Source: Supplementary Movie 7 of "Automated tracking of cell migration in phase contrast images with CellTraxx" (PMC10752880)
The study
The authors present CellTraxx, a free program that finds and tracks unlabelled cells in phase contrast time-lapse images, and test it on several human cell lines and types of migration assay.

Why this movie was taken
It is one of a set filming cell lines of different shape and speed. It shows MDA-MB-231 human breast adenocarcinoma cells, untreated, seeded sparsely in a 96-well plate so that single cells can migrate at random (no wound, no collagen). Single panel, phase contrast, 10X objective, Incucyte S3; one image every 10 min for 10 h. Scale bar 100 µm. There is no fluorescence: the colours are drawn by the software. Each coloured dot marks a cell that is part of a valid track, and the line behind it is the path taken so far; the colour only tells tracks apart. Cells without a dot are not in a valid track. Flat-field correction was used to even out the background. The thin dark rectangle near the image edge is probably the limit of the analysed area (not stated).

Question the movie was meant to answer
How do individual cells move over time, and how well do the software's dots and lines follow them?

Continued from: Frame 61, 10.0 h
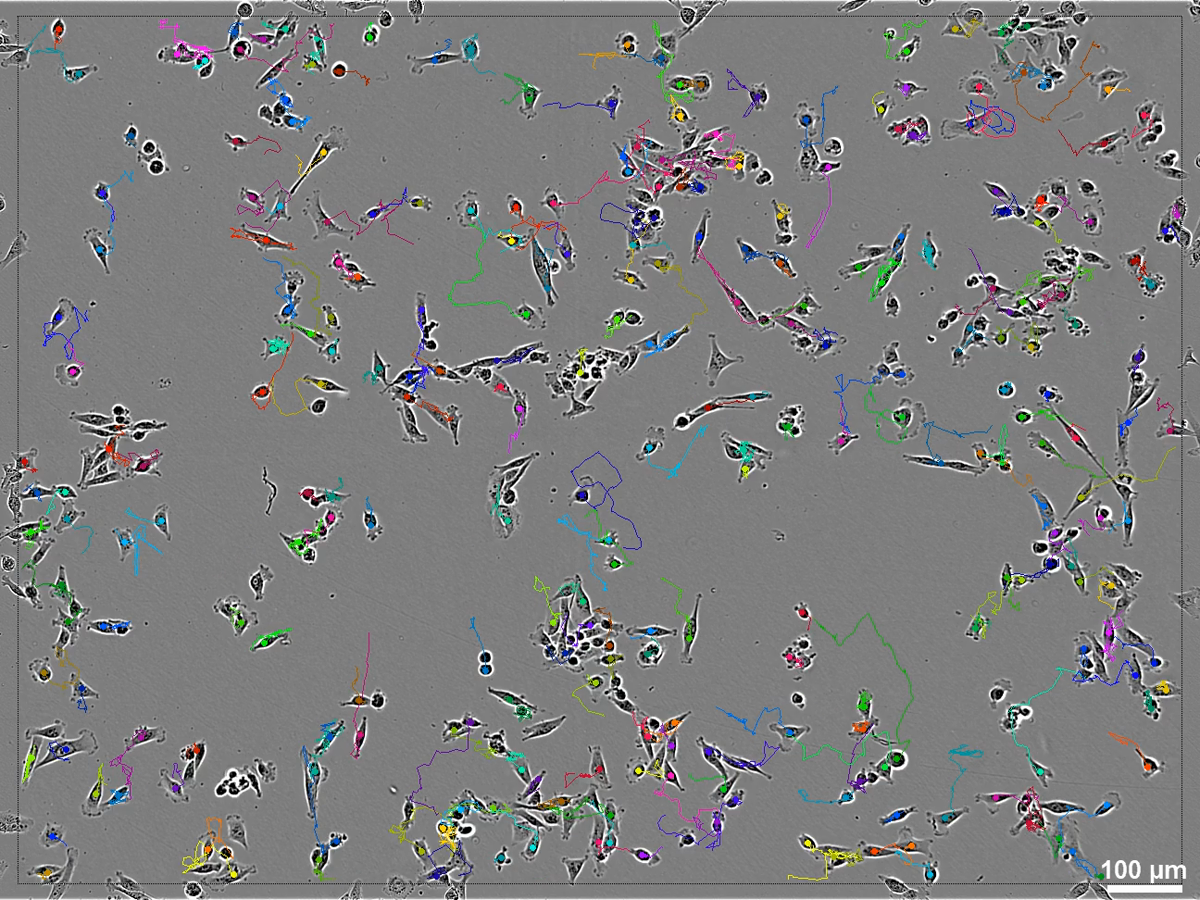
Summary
These MDA-MB-231 cells move mainly as individuals, balancing actin-driven protrusion, integrin adhesion and myosin contraction, and they divide throughout. That machinery is known from other work; this movie shows only its outcome in shape and position. At 0 h, spindles, spread cells and bright round cells coexist. At least twelve cells round from a spread shape into a smooth sphere, hold it for mostly 30–70 min and are then cut into two similar bodies (for example 3.3–3.8, 4.0, 5.8, 6.3, 7.3, 7.8–8.3 and 9.7 h). Several pairs cling, flatten in one outline and separate one to three hours later (5.0, 6.3–7.0, 7.7–8.0 h). Other cells contract without dividing: a spindle collapses at 4.8 h and re-extends by 5.5 h. Clumps do the same together, drawing in from a spread state and re-spreading (2.7–3.2, 4.2–4.7 h). Contacts form, stretch into strings and part (1.8–2.3, 5.0–5.7, 8.0 h), consistent with weak cell–cell adhesion, yet loose groups persist to 10 h. A few lobed cells may be dying. The cell-covered area grows by about a quarter, through division, spreading or both. The population shows no shared heading.

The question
The movie answers this partly. Individual cells move in different directions, by short persistent runs, sharp turns and long stalls, and many change shape far more than position: over 2 h the typical dotted cell ends only about 15–20 µm from its start. By 8.3 and 10.0 h, the looping cell near the centre has a path much longer than its net displacement. Dots follow isolated, well-outlined cells well, including some through division, when a daughter gains its own dot (5.0, 7.7, 8.5 h). They are less reliable in clumps, during contact or after rapid rounding: touching cells share dots (0 h), tracks end at contact (4.7 h), a dot stays on bare substrate as its cell rounds (5.5 h), loops circle inside a barely moving flat cell (6.2 h), and one path joins a cell to a thread (10.0 h). Speeds and error rates still need manual comparison.

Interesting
First, rounding has at least two fates. Smooth spheres that last half an hour or more often cleave, while ruffled, quickly collapsed cells re-extend within about 40 min (4.8–5.5 h). Mitotic rounding and loss of adhesion may share the same contractile machinery (PMC10165398). I am confident of the outcomes, less of the causes. Paxillin and histone reporters, with mild myosin inhibition, would separate them.

Second, some round cells travel tens of micrometres without spreading, with different headings (1.3–2.3 h), and one shifts about 40 µm shortly before cleaving (7.3–7.8 h). Local flow or rolling seems likelier than active crawling, because mitotic cells grip the matrix poorly (PMC10104879), but confidence is moderate. Inert beads, faster imaging and an actin inhibitor would test this.

Third, cells stretch along or between neighbours and then collapse back into groups (7.0–7.5, 8.3–8.8 h). Contacts may serve as temporary anchors that slow dispersal; this is tentative, because substrate adhesions could do the same. Traction-force imaging, membrane labels and sparser seeding would help.

